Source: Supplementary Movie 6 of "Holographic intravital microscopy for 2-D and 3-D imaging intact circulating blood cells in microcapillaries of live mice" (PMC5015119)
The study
The authors use label-free holographic (quantitative phase) microscopy to image blood cells moving in intact capillaries of the mesentery of anaesthetised BALB/c mice. Static light scattering from surrounding fat tissue is subtracted, leaving mainly the signal of moving blood cells.

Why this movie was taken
It belongs to the sepsis-model experiment. Lipopolysaccharide (LPS, 20 mg/kg in 100 µl PBS) was injected into the tail vein; a separate movie shows the PBS control. Six panels show the microvasculature at t = -5 min, at LPS injection, and at 15, 30, 45 and 60 min. All panels play together, each a 500 ms recording at 1,000 frames per second; the printed elapsed time runs from 1 to 500 ms. No dye is used: colour shows optical phase delay, which reflects the dry mass (mostly haemoglobin) of red blood cells. No colour bar is shown; darker red appears to mean higher values on a pale background. Each field is 57.2 µm × 57.2 µm; scale bar 10 µm.

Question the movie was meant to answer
How do red blood cells move through the capillary at each time point before and after LPS injection, and does their flow differ between panels?

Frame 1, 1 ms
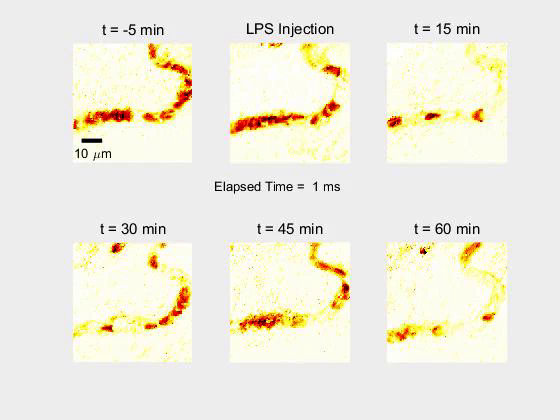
This is a single mesenteric capillary loop, barely wider than a mouse red cell, bending sharply before running into a straighter stretch. Red cells are the main signal because their haemoglobin gives them high dry mass and so a large phase delay; plasma and the endothelial wall are nearly invisible. Normally the arteriole-to-venule pressure difference drives red cells through such vessels in single file, folding to fit, often as trains separated by plasma gaps. Red cell speed and spacing together set oxygen delivery. In other work, LPS acts through TLR4 on leukocytes and endothelium, and sepsis leaves more capillaries with stopped or intermittent flow, with leukocyte and platelet adhesion and stiffer red cells among the suspected causes (PMC3224481). The experiment asks whether this capillary follows that course within an hour.

At 1 ms, red cells occupy the loop at every time point, but unevenly. Before LPS they nearly fill it, and at injection a long train packs the straight segment. At 15 min only about three isolated cells or small clumps remain; at 30 min cells queue around the bend; at 45 min a train returns. At 60 min red cells are sparse again, and a smooth, paler cell at least 11 µm long, much longer than a red cell, lies in the inlet: possibly a leukocyte squeezed into a sausage shape. Capillary haematocrit fluctuates from moment to moment, so these differences cannot yet be attributed to LPS, and one instant cannot distinguish flowing cells from stalled ones.

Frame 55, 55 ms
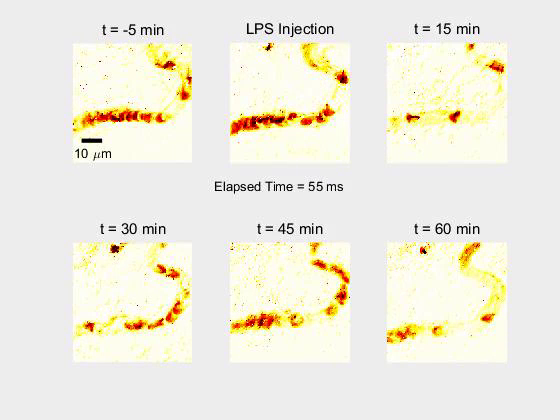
Red cells were flowing freely in only three panels, before LPS and at 15 and 30 min, and all movement ran the same way: down through the bend, then along the straight segment. Before LPS, cells cross the inlet at about 1.3 mm/s, the bend at 0.8 and the straight segment at 0.65, so both speed and cell supply are high.

At injection the packed train only creeps, about 4 µm in the bend and 2 µm in the straight segment (below 0.1 mm/s), so dense packing does not mean brisk delivery. The sparse cells at 15 min and the queue at 30 min advance some 8–12 µm, about 0.2 mm/s. At 45 min an already slow column loses its remaining speed and comes almost to rest by about 50 ms. At 60 min the red cells hold their positions, as does the long pale cell in the inlet apart from slight creep.

The creep at injection is too early for TLR4-driven inflammation; handling, the bolus, arteriolar tone or a passing pause could explain it. Low driving pressure or a downstream plug could explain the 60 min pause, but 54 ms is shorter than a typical anaesthetised mouse heartbeat, roughly 130–140 ms (PMC12757355), so it may be only a trough in pulsatile flow.

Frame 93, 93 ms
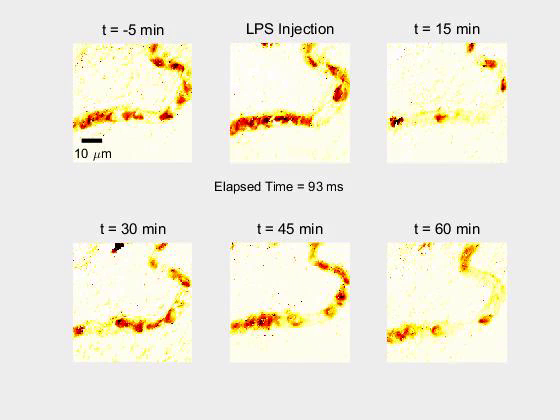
Flow at injection restarts. For the first 60 ms its red cells barely creep; then, between about 60 and 72 ms, the whole column speeds up three- to four-fold, to roughly 0.3 mm/s in the bend and 0.2 in the straight segment, and fresh cells enter at 0.6–0.7. Because inlet, bend and straight segment accelerate together, a rise in driving pressure or relief of resistance outside this field is more likely than the freeing of one stuck cell.

Red cells bunch up in the straight segment wherever flow persists. Before LPS they slow from about 1.2 mm/s in the inlet to 0.8 in the bend and 0.57 farther along, and the sparse cells at 15 min also slow. A likely cause is a wider straight segment, where the same volume flow moves more slowly: red cells fill a track roughly 4.4 µm wide in the inlet and 5–5.5 µm there.

At 30 min the queue advances about 5–7 µm and new cells still enter. At 45 min the column has almost stopped, so being full of cells no longer means oxygen supply. At 60 min red cells stay put apart from slight creep, making a longer stall more plausible, though 93 ms may not yet span a heartbeat.

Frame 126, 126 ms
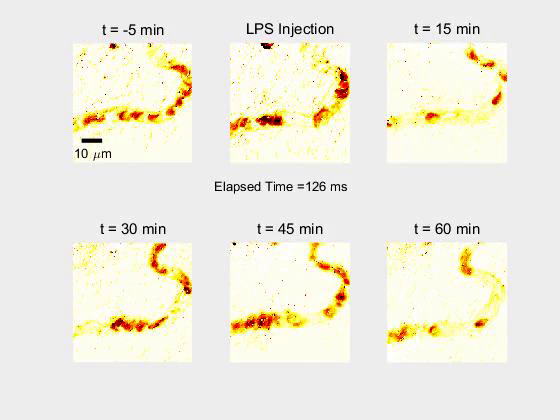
Flow in a single recording can change several-fold within tens of milliseconds. At injection, the newly moving red cells speed up again, from about 0.25 to 0.5 mm/s in the bend and from 0.2 to nearly 0.4 in the straight segment, so the near-standstill at the start was a transient state of this capillary. A cardiac pressure pulse is a plausible cause, since an anaesthetised mouse heartbeat lasts roughly 120–150 ms, but a change in downstream resistance would look similar. Before LPS, cells leaving the bend slow from about 0.7 to 0.55 mm/s. In both panels a plasma-rich stretch now enters upstream, so red cell supply is uneven even when flow is brisk.

At 15 min, the straight-segment cell slows to about 0.13 mm/s. At 30 min, the queue's rear closes up behind a front that advances only about 3 µm. The 45 min column is essentially stationary. At 60 min, the red cell near the bend exit creeps 2–3 µm downstream and those beyond it about 1 µm, arguing against complete blockage there.

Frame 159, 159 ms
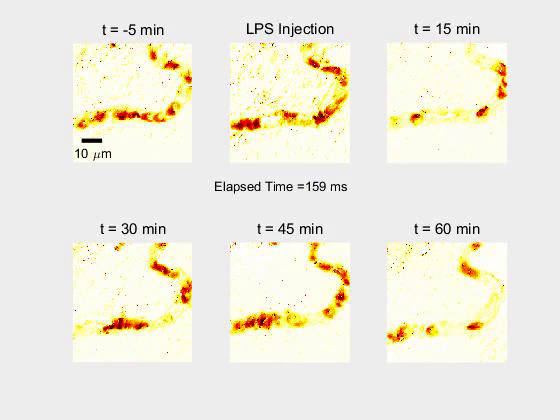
Red cells keep packing together on leaving the bend, and spacing shifts within tens of milliseconds. Before LPS, newly arriving cells run at about 1.1 mm/s in the inlet and 0.7 in the bend, while cells ahead slow to 0.6 and merge into a tight row. At injection, the dense train moves steadily at about 0.3 mm/s; the followers enter the straight segment faster, then slow to match it. This repeated slowing at the same site favours a wider straight segment, though resistance downstream could contribute.

At 15 min, the straight-segment cell recovers to about 0.2 mm/s while three cells bunch in the bend. At 30 min, the queue's rear gains about 6–7 µm against 4 µm at its front, compacting further.

At 60 min, the long pale cell advances about 4 µm out of the inlet and a red cell enters behind it, but the straight-segment cells move only 1–2 µm: this is very slow perfusion rather than a full stall. The 45 min column stays essentially still. With 159 ms now probably covering about one heartbeat, a brief pulse trough explains that stop less well; a downstream plug or weak driving pressure remains possible.

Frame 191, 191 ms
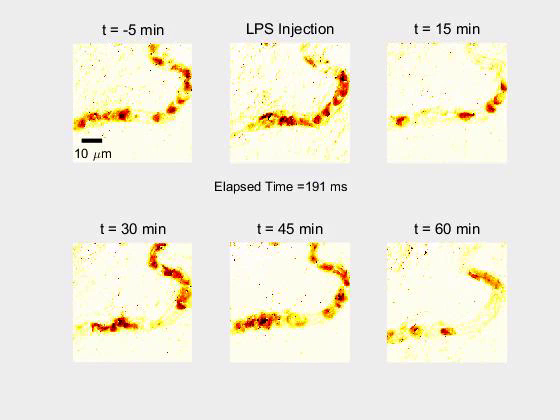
Flow through the capillary restarts at 60 min. All its cells gain speed gradually until about 168 ms, then within some 10 ms jump from roughly 0.15 to 0.6 mm/s. The red cell near the bend exit stretches into a thin streak as it goes, and the long pale cell is carried out of the inlet and around the bend, with a red cell closing up against its rear. The earlier very slow perfusion was therefore intermittent, not a lasting plug. A returning pressure pulse or release of a downstream obstruction could explain the restart.

At injection, red cells also surge to about 0.7 mm/s in the bend as the old train leaves. Followers catch a slower cell near one wall and overlap it, evidence that the straight segment can hold cells side by side. Before LPS, flow stays brisk: cells round the bend at about 0.8 mm/s.

At 15 min, sparse cells move steadily at about 0.2 mm/s. At 30 min, the queue advances about 5 µm at both ends, so compaction has paused. The 45 min column remains still for longer than a typical heartbeat, making weak driving pressure or downstream obstruction likelier there.

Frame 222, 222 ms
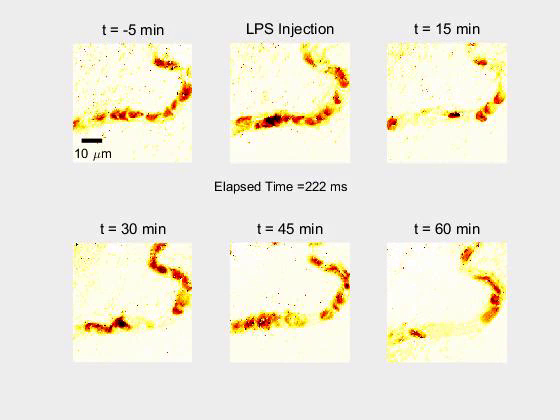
The 60 min restart continues as fast perfusion. The red cell beyond the bend advances about 14 µm, at roughly 0.4 mm/s and then 0.6–0.7. The long pale cell leads a red cell train around the bend, with red cells packed directly against its rear, and more cells enter. A full pressure pulse or relief of downstream resistance could do this; a persistent complete plug cannot.

The 45 min column stirs too. It speeds up weakly for about 20 ms, reaching only 0.1–0.15 mm/s upstream of the straight segment near 215 ms; bend cells creep 2–3 µm and supply thins upstream, so the vessel is nearly, not absolutely, stalled.

Before LPS, flow quickens: cells leaving the bend slow from about 1 to 0.75 mm/s and join a tight row. At injection, two-lane flow is clearer: the near-wall cell, earlier the slower one, now draws ahead at about 0.36 mm/s, while the dense clump beside and behind it makes nearer 0.25.

At 15 min, cells slow to about 0.15–0.2 mm/s as another enters. At 30 min, flow drops to about 0.1 mm/s, and a dense knot, bulging to one side of the lumen, holds position while cells ahead creep on, possibly a red cell caught at the wall.

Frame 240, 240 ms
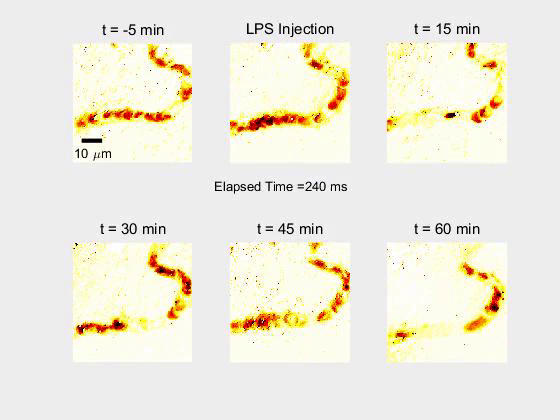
The 60 min flow stops abruptly. Its cells are still running at about 0.7 mm/s at 230 ms, but within some 8 ms they fall below 0.2 and by 240 ms creep at roughly 0.1, so the burst lasted only about 60 ms. Every cell brakes at once, from the inlet to the far straight segment, which points to a fall in driving pressure or a block outside this field, not to one cell jamming in view. The long, smooth, lower-phase cell comes to rest at the bend exit with red cells packed behind it. About 13 µm long against some 7 µm for a red cell, it fits a deformed leukocyte better than a flattened red cell.

Before LPS, flow is still quickening: about 1.5 mm/s in the inlet, 1 in the bend and 0.9 beyond. At injection cells slow from about 0.65 mm/s in the bend to 0.4 in the straight segment, where they pack, which supports a wider segment plus some crowding.

At 15 min straight-segment flow falls to about 0.1 mm/s, although another cell enters. At 30 min the dense knot moves only 1–2 µm. At 45 min the column stays nearly stalled; paired ring-like cells behind it may be red cells resting as discs under low shear.

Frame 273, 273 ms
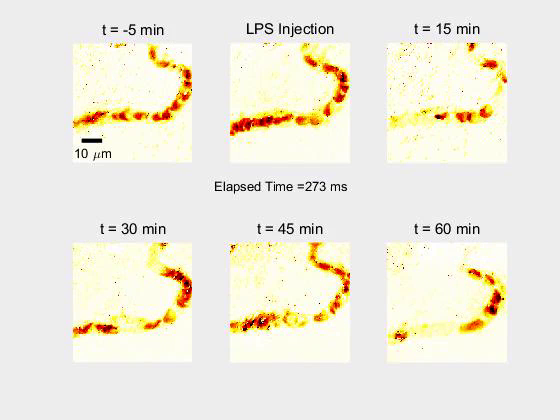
Flow at 60 min stays nearly stalled after its 60 ms burst. The long pale leading cell advances only 2–3 µm and the straight-segment cell hardly moves, while upstream cells close up by about 3–4 µm. Alternating drive or transient downstream obstruction fits; the pale leading cell might also add resistance.

At 30 min flow revives: the queue's front cell leaves the bend at about 0.4 mm/s. The dense knot loosens and moves downstream about 4–5 µm, so any wall contact was brief, but plasma now fills the vessel behind the queue.

Before LPS, flow reaches its fastest, about 1.7 mm/s in the inlet, 1.1 in the bend and 0.85–0.9 in the straight segment, after a gradual rise over some 100 ms, with new cells following in a spaced file. So smooth a swell, lasting longer than a single typical heartbeat, suggests slower changes in driving pressure or tone. At injection, the dense train runs at about 0.35 mm/s as faster cells refill the bend. At 15 min, bend cells at about 0.2–0.3 mm/s bunch behind a leader at 0.14. The 45 min column stays nearly stalled.

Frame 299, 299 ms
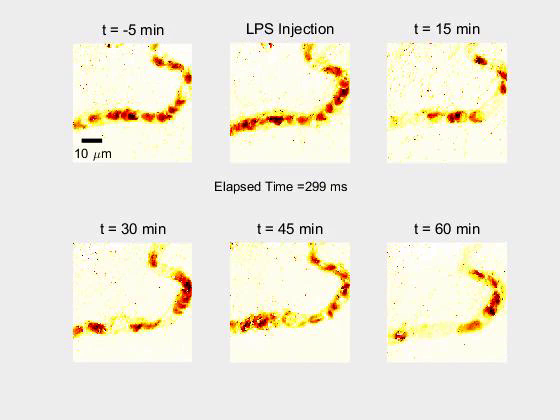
At 60 min the capillary is stalled again. The downstream straight-segment cell stays put, while the pale leading cell and the cells behind it creep only about 1 µm. If heartbeats alone drove the earlier burst, another should begin near 300 ms. The first stop, though, lasted about 170 ms, longer than a typical beat, so an intermittent downstream obstruction or weak driving pressure remains likely.

At 30 min two cells leave the bend at roughly 0.3 mm/s and pull away from the tightly packed queue behind them, opening a plasma gap, as a new cell enters upstream. Farther downstream the former straight-segment knot drifts on at about 0.2 mm/s, so whatever held it there has let go.

Before LPS, the tail of a file takes the bend at about 1 mm/s and the straight segment at nearly 0.9, still close to its fastest. At injection, a follower at about 0.5 mm/s closes on the train, whose darkest patch probably marks overlapping cells. At 15 min, straight-segment cells travel at 0.1–0.2 mm/s. The 45 min column remains nearly still until its upstream cells begin to stir at the very end.

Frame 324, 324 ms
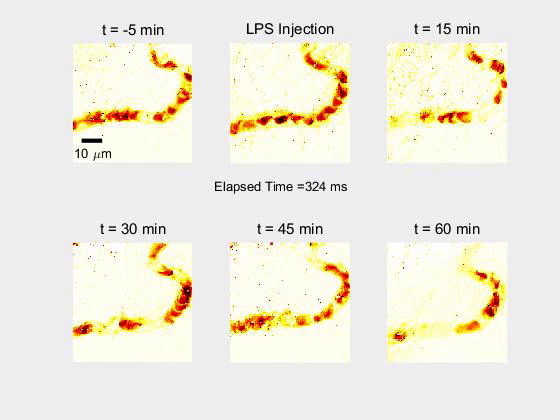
The 45 min capillary moves again, but only as a brief surge. From about 295 ms its upstream cells quicken to roughly 0.3 mm/s near 305 ms, then fade to 0.1 by 324 ms; cells between the bend and the dense clump cover about 6–8 µm and the upstream tail follows. The clump itself moves only 1–3 µm, so cells close up behind it. Even this long near-stop was therefore reversible. The surge peaks about 90 ms after the weaker stir near 215 ms, and recovering pressure or partial release of downstream resistance could explain it.

The 60 min capillary stays stalled, with cells creeping just 1–2 µm. No new burst has come about 150 ms after the last one began, which weakens a purely heartbeat-driven explanation.

At 30 min, cells leaving the bend travel at about 0.25–0.35 mm/s and others enter, but the core of the packed bend queue gains only 2–3 µm, supporting crowding or friction there.

Before LPS, cells enter the straight segment at about 1 mm/s, then slow to 0.8. At injection the vessel stays packed at about 0.3 mm/s. At 15 min, cells at 0.2 mm/s close on a slower leader.

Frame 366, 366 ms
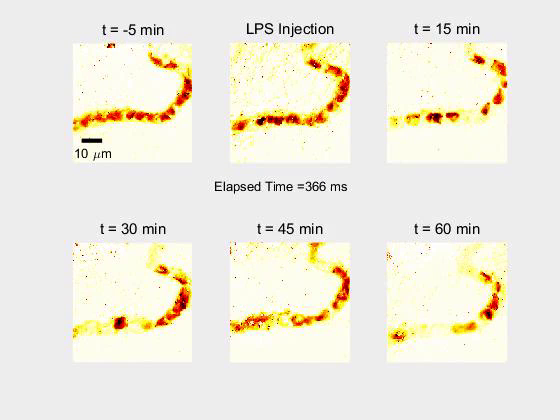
The 45 min surge has not become brisk flow. Bend cells and the column's upstream tail advance only about 4–5 µm, near 0.1 mm/s, while the downstream clump scarcely shifts, so the column compacts against it. A new red cell appears upstream behind a plasma gap, so the capillary is still being fed. Weak drive or resistance beyond the clump remains plausible.

At 60 min the cells creep 2–3 µm at most, making this second near-stall about 130 ms long.

At 30 min the front cells leave and the straight segment is left with a single compact, high-phase object. It forms as the two cells that left the bend together slow, converge and overlap, then moves only about 3 µm. It sits where the earlier knot bulged to one side of the lumen, so that site may catch or widen the stream. The packed bend queue advances about as little while followers cover about 8 µm, so crowding persists.

Before LPS, arriving cells close the gap into a nearly unbroken row. At injection the packed train holds about 0.25 mm/s, though supply thins upstream. At 15 min the cells travel at 0.13–0.2 mm/s.

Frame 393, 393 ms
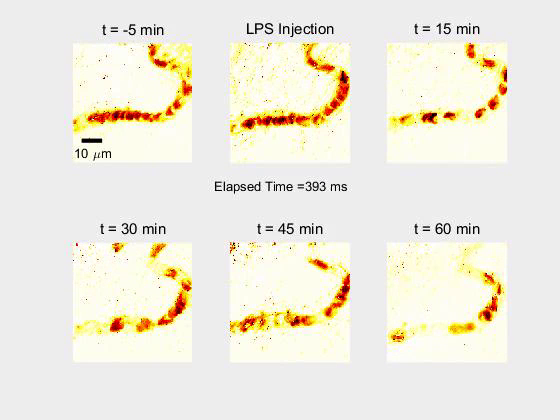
The 45 min capillary picks up speed again, so its weak flow looks intermittent, not fixed. An upstream red cell advances about 9–10 µm (roughly 0.35 mm/s) and the column's tail about 7 µm. Cells ahead of the bend draw away, opening a plasma gap, while the downstream clump loosens into ring-like cells. These are probably discs lying partly face-on, undeformed by strong shear. Three surges of growing strength, near 215, 305 and 390 ms, now lie about 90 ms apart, so a pressure pulse may set their timing. That would need a heartbeat near 680 per minute, faster than usual under anaesthesia, so partial relief of downstream resistance remains possible.

At 60 min cells creep only 1–2 µm, extending this near-stall to about 160 ms.

Before LPS, cells compact into a tightly stacked train moving at about 0.7 mm/s, probably through crowding rather than adhesion, as spaced followers enter. At injection, the train holds about 0.25 mm/s and upstream supply recovers. At 15 min, straight-segment flow drops to about 0.1 mm/s while bend cells make little more. At 30 min, the straight-segment object creeps below 0.1 mm/s, but followers still arrive faster.

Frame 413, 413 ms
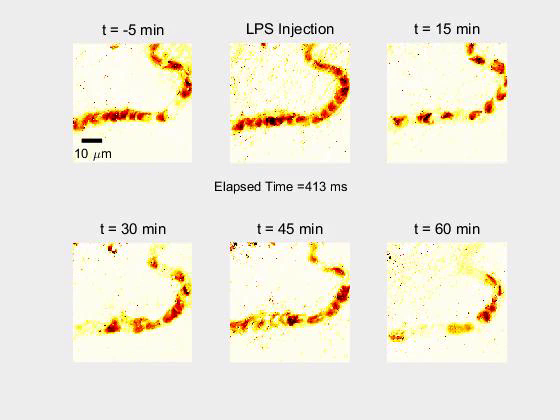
The 45 min capillary now carries its strongest flow so far. An upstream red cell slides about 9 µm into the bend (roughly 0.4 mm/s), another enters behind it, and the front of the bend group moves similarly, closing the recent plasma gap. Cells ahead advance only 3–4 µm, and one dense patch darkens, probably as cells overlap or turn edge-on. Downstream resistance has probably eased only partly, though the wider segment alone would slow them.

At 60 min, cells shift about 1 µm and none enters upstream. This near-stall has lasted about 180 ms and now exceeds the first visible stop, so a single pulse trough is a poor explanation; weak drive or obstruction fits better.

Before LPS, a cell rounds the bend at about 0.9 mm/s, leaving a plasma gap behind it, while the row ahead moves at about 0.65. At injection, a nearly unbroken column holds about 0.25 mm/s. At 15 and 30 min, straight-segment cells crawl at about 0.1 mm/s while upstream cells arrive at about 0.25.

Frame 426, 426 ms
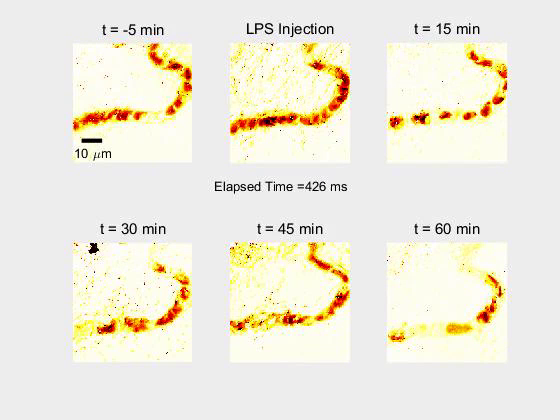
Vessel shape, more than crowding, slows red cells after the bend. Before LPS, a lone cell covers about 11 µm at 0.85 mm/s, slows on entering the straight segment and joins the row there at about 0.6. The next train rounds the bend at similar speed, and its leading cell has only plasma ahead, so whether it slows at the same place is the test to watch. Inlet, bend and straight segment keep a nearly fixed speed ratio as flow rises and falls, as expected if the same volume passes through successively wider parts.

At injection, the column moves about 3 µm (0.24 mm/s) through a patch that stays dark, so that patch marks where passing cells overlap, not cells that are stuck. The column's tail comes in from upstream faster, leaving plasma behind it.

At 45 min, feeding continues: upstream cells advance 4–5 µm at about 0.35 mm/s and form an almost continuous file, yet the dense patch creeps 1–2 µm, a stronger slowing than geometry gives elsewhere, so local crowding probably adds resistance. At 30 min, the former knot and lead object move about 2–3 µm; at 15 min, cells again close up behind slower leaders.

At 60 min, cells shift 1 µm or less; this near-stall is now about 190 ms long.

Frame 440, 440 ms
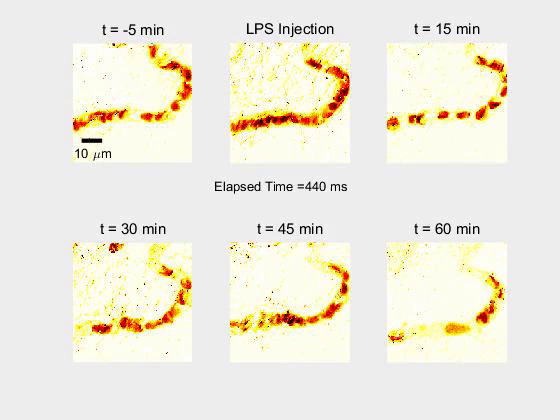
At 45 min, cells are delivered faster than they clear. The tail of the upstream file sweeps into the bend at roughly 0.6–0.9 mm/s, leaving plasma behind it, while the dense patch just past the bend keeps its rear in place, creeps forward and lengthens as followers pack against it. Driving pressure is therefore reaching this capillary, so at this moment crowding or downstream resistance looks more limiting than weak drive, though a wider segment also slows cells.

Before LPS, three cells approach the straight segment at about 0.8 mm/s with plasma ahead, and gain on a row moving at 0.55, narrowing the gap. At injection, the column's tail closes in at about 0.5 mm/s, making the train continuous, and another cell follows across a gap.

At 15 min, straight-segment cells crawl at 0.1–0.17 mm/s. At 30 min, bend cells nearly catch the former knot, which moves at about 0.2 mm/s.

At 60 min, cells shift 1 µm at most; this near-stall now lasts about 205 ms.

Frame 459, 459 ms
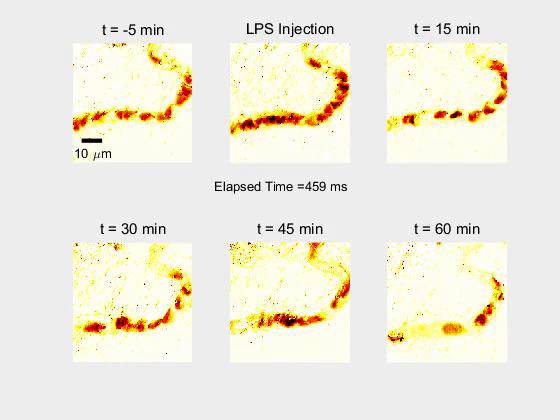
At 45 min the limiting resistance now looks more local. Cells ahead of the dense patch thin out and drain downstream at about 0.25–0.4 mm/s behind a widening plasma gap, while the patch keeps its rear at the bend exit and its front creeps at about 0.1 mm/s. That makes a complete plug beyond it less likely and favours crowding or friction within the patch. Bend cells still arrive at about 0.5 mm/s and another enters, so upstream pressure persists.

Before LPS, a cell runs in at about 1.2 mm/s and takes the bend at 0.8, and straight-segment cells travel at 0.6, spreading into a spaced file. Those that entered behind a plasma gap slowed just past the bend with nothing ahead to hold them, which supports a wider lumen. At injection, the tail closes in at about 0.7 mm/s behind a train making 0.3. At 15 min one cell moves only about 1 µm while those ahead and behind gain about 4, suggesting brief wall contact or a slow near-wall path. At 30 min cells continue at 0.15–0.3 mm/s.

At 60 min the pale cell shortens and broadens in the wider lumen, creeping about 2 µm while its neighbours barely move, as a relaxing leukocyte would. The near-stall reaches about 225 ms.

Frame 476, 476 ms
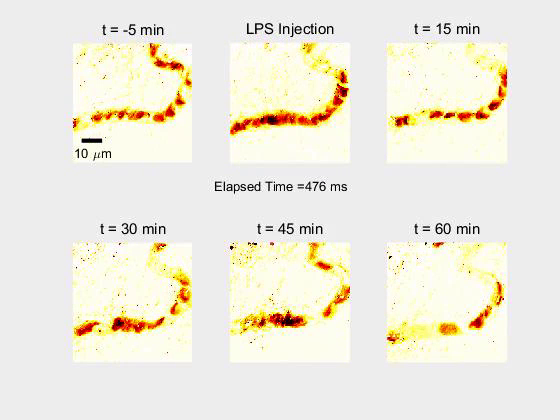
Red cells at 45 min crowd into the dense patch faster than they leave it. The patch's rear closes up by about 8–9 µm while its darkest part barely moves, so cells probably overlap or lie side by side. A plasma gap widens behind it even though upstream cells still arrive at about 0.5 mm/s, which again favours local crowding or friction over absent drive.

Before LPS, a cell runs in at about 1.2 mm/s and rounds the bend at nearly 0.8 with a train following, and straight-segment cells at 0.6–0.7 gather into a tight row. At injection, the last cell catches the packed column at about 0.9 mm/s, leaving plasma upstream.

At 15 min, cells coming out of the bend at 0.25–0.3 mm/s close on slower leaders, and upstream supply thins. At 30 min, followers merge into a new dense knot at the same place along the straight segment where cells twice piled up before, so a local feature of the lumen probably catches them; it advances only 1–2 µm while the cell ahead gains 4.

At 60 min the red cells near the bend exit quicken to nearly 0.2 mm/s and gain 3–4 µm on the pale cell, which moves about 2 µm: a recovery of flow, not yet another burst.

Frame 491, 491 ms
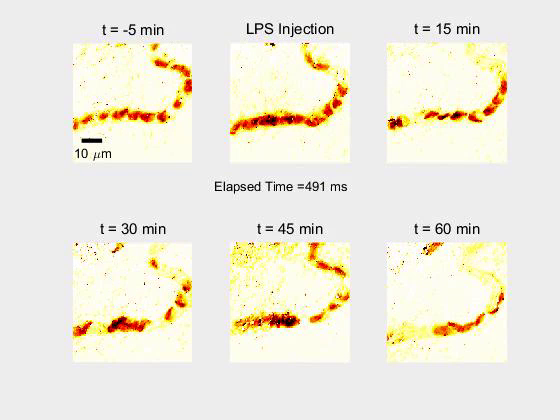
Red cells at 60 min have begun a second burst, ending a near-stall of roughly 240 ms. The front of the queue speeds up and covers about 9 µm (0.6 mm/s overall), catching the pale cell, which advances only about 3 µm. The cells behind it draw out into a thin file. Returning pressure or eased downstream resistance could restart flow; red cells running up against the pale cell suit a slow leukocyte, though a wider segment also slows cells. No red cell follows upstream, so supply remains poor.

At 45 min, cells arrive at about 0.45 mm/s and space out in the bend, while the dense patch's core barely moves and its rear tightens by 3 µm. At 30 min, followers close 4–5 µm on the knot against 2 µm at its front.

Before LPS, cells keep about 0.75 mm/s through the bend. At injection, the train's tail gains at 0.45 while the column keeps flowing at about 0.3 through its dark patch, so a dense patch alone does not mean a stall. At 15 min, flow stays near 0.2.

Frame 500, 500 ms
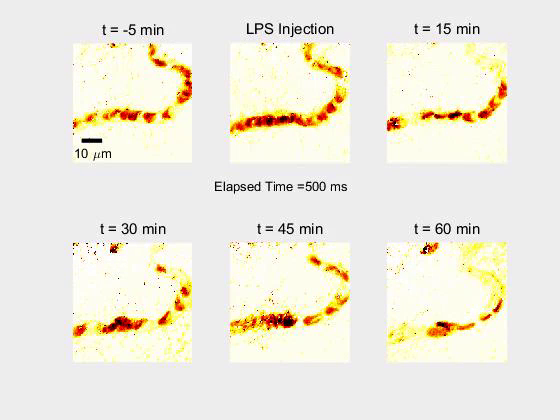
At 60 min a red cell is overtaking the pale cell at the end of the recording. The front of the queue slides alongside and partly overlaps the pale cell, which advances only about 2 µm, while cells behind keep the burst going at roughly 0.4–0.7 mm/s. The pale cell is therefore slow but not occluding. A leukocyte near one wall would fit, although phase alone cannot identify it, and no red cells follow.

At 45 min, cells arrive at about 0.4 mm/s behind a creeping dense patch as the upstream entry empties. At 30 min followers close on an almost stationary knot, and at 15 min cells bunch behind slow leaders. Before LPS, cells leave the bend at 0.7–0.8 mm/s. At injection, new cells replenish supply behind the slow train.

Overall, flow was fastest and steadiest before LPS and most intermittent at 45 and 60 min, as expected if LPS impairs perfusion. However, slowing was already present at injection, and half-second samples of one capillary, without the PBS control here, cannot establish cause.

